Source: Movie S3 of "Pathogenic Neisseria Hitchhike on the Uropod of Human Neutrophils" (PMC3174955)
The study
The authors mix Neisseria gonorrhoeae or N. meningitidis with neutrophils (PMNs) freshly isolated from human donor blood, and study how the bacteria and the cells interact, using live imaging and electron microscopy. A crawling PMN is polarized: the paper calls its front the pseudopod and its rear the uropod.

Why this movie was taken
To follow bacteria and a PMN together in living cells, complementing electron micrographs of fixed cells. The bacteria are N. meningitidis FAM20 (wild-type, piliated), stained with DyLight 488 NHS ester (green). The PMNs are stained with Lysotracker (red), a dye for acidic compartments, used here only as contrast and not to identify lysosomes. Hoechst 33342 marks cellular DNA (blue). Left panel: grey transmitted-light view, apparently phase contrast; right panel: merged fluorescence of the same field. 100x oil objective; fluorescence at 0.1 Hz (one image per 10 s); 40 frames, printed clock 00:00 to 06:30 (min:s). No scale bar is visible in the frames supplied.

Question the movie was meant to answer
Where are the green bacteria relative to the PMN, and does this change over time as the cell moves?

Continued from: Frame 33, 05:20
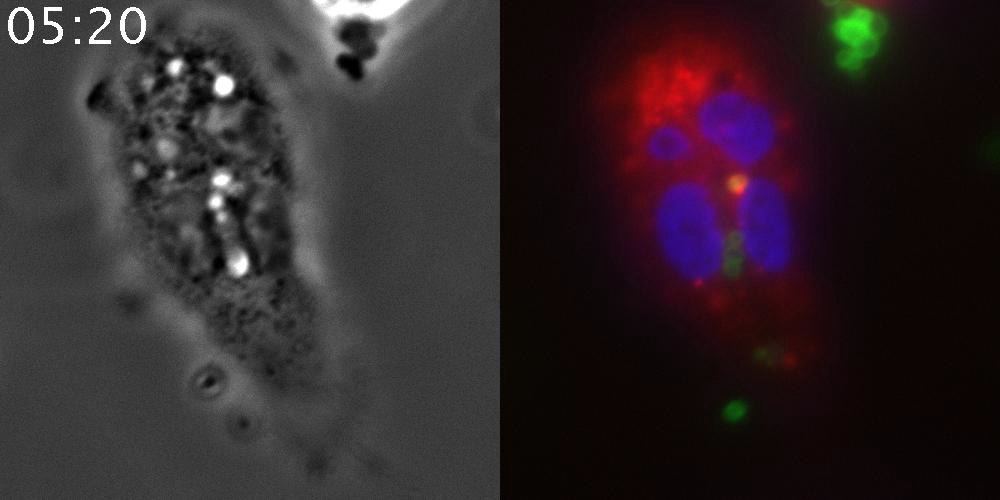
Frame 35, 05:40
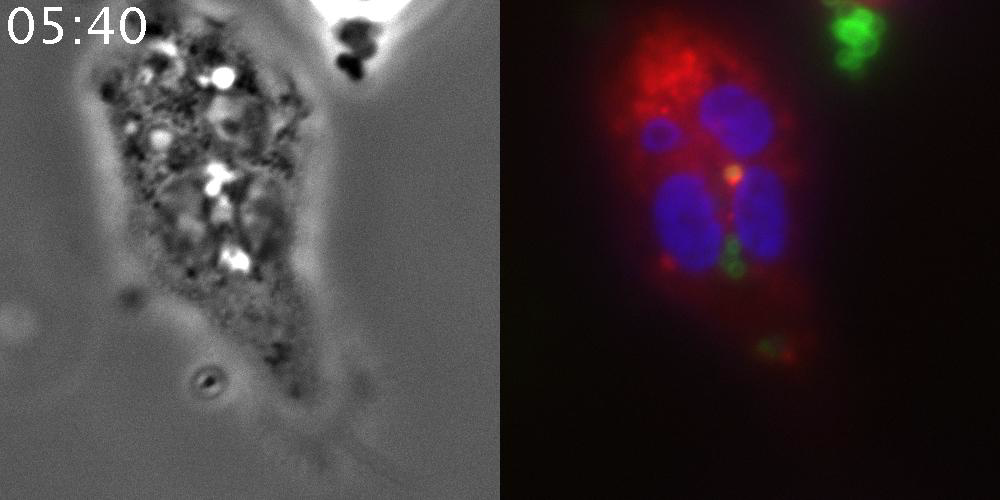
The neutrophil resumes forward crawling and its front gains ground, while inward transport of the bacteria stops. Folds form at the leading end by 05:30 and dark ruffles pass the field edge by 05:40, and a thin veil on one flank thickens into jagged folds, so actin assembly is probably active at several sites. Nuclear lobes and the mixed spot move forward together and the rear tapers, as expected if myosin II contraction is again squeezing it.

The DyLight-labelled column hardly moves and slips back relative to the nucleus, now extending just behind the rear lobes. This weakens my dynein proposal, or at least means that any hauling was brief. The phase-bright body stays with these bacteria but becomes irregular, perhaps a vacuole being remodelled. Small Lysotracker puncta appear between column and mixed spot, though acidification around the column is not shown.

The hindmost bacteria and their punctum edge forward, and dark bodies become clear there as the tail thins. Bacteria therefore persist at the uropod, with trailing fibres behind; uptake remains unresolved.

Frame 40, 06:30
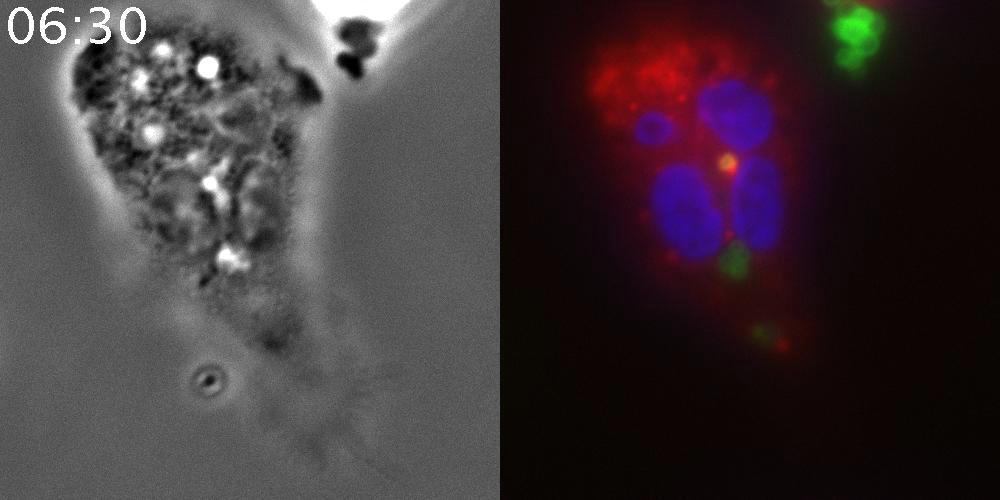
The neutrophil loses its forward drive and becomes wedge-shaped, with a broad, contested front and a tapering uropod. The nuclear lobes and mixed spot edge forward until about 06:10, then nearly stall, while the front draws back into view. Lysotracker-stained granules spread sideways into a band. Ruffles keep forming and collapsing at the front flanks, and large dark ones occupy both corners by 06:30, so actin assembly probably still lacks one dominant site. One ruffle points toward the forward bacterial clump without visible contact.

The DyLight-labelled column compacts into a rounded cluster and slips slightly backward by 06:00, leaving it just behind the lobes; the phase-bright body stays with it. Sustained inward hauling by dynein is therefore not supported. The hindmost bacteria and their punctum advance about as far as the nucleus, as expected if they ride a shortening uropod, while fibres stay spread behind.

The movie thus ends with these bacteria on the uropod side of the nucleus, in two groups. The position of the bacteria changed as the cell reshaped, but internalization remains unproven.

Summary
A neutrophil crawls by pushing its front out, probably with actin, and pulling its rear in; in mouse neutrophils, uropod retraction needs RhoA-driven myosin contraction (PMC3808352). Anything bound to its surface can therefore be carried or rearranged. At 00:00 the cell is polarized, with meningococci already at its presumed uropod. It extends a pseudopod at 00:30 while a thin sheet starts to spread from the old rear, withdraws the pseudopod by 01:00 and moves its nucleus toward the sheet until 01:20. This reversal fails: the nucleus turns back by 01:30, and by 01:50 the original front leads again and the sheet thins into a fibrous tail. The body then pulls forward in steps, mostly before 03:30, while frontal ruffles form and collapse. The nucleus ends about half a body length ahead of its starting point. The bacteria lag when the body advances and catch up when the uropod shortens, as if held elastically. By 04:20 uropod material has probably heaped around them. Cytoplasm refills the rear by 04:50, and some bacteria move up between the rear nuclear lobes by 05:20. At 06:30 they lie in two groups.

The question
The movie answers it largely. The DyLight-labelled bacteria associated with this cell stay on the uropod side of the nuclear centre whenever they can be resolved (00:00, 02:40, 04:20, 06:30), although the nucleus reverses twice. Their distance changes: the body overlaps them at 01:20 to 01:30 and leaves them behind again by 01:50; the gap is widest around 03:30; and one group enters the notch between the rear lobes at 04:50 to 05:20, then sits just behind them, about as far from the nuclear centre as the bacteria were at 00:00. The hindmost group remains in the tail. The mixed spot between the lobes is an exception if it is an ingested bacterium. Because the bacteria start at the rear, transport from pseudopod to uropod is not shown here; in companion Movie S1, a microcolony touched by another PMN's spreading edge is trailing at its rear within about two minutes. Widefield images cannot separate surface-bound from internal bacteria, and this is one cell.

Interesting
First, the bacteria split into two groups after 04:20, one moving inward with a phase-bright body and one staying with a Lysotracker punctum. That punctum already overlapped or abutted a weakly DyLight-labelled diplococcus around 02:00, so the two groups may have differed before they parted. Uptake may occur at the uropod, bacterium by bacterium. I am confident of the split, unsure of uptake. Adding antibody against external bacteria, with a membrane dye and confocal stacks, would test it.

Second, the mixed spot looks steadily less Lysotracker-rich, but its DyLight signal stays about constant after 00:10. The Lysotracker signal falls, in the spot and in the cytoplasm just around it, and from 03:30 it lies slightly behind the DyLight signal. Acidic granules may be leaving a bacterium, or a phagosome's pH may be rising; human neutrophil phagosomes can become alkaline through NADPH oxidase activity (PMC4401748). Confidence is low, since the early Lysotracker signal is saturated and focus or overlap could contribute. Ratiometric pH-sensitive labelling, with and without oxidase inhibition, would help.

Third, a front-like sheet grew from the rear beside the bacteria, then gave way. Bound bacteria might locally promote protrusion, or two fronts may simply have competed for dominance, as proposed for polarizing neutrophils (PMC10553818), without a chemoattractant gradient to settle it. The transient sheet is clear; its cause is unknown. Compare uninfected cells and non-piliated bacteria using an F-actin reporter in neutrophil-like cells.

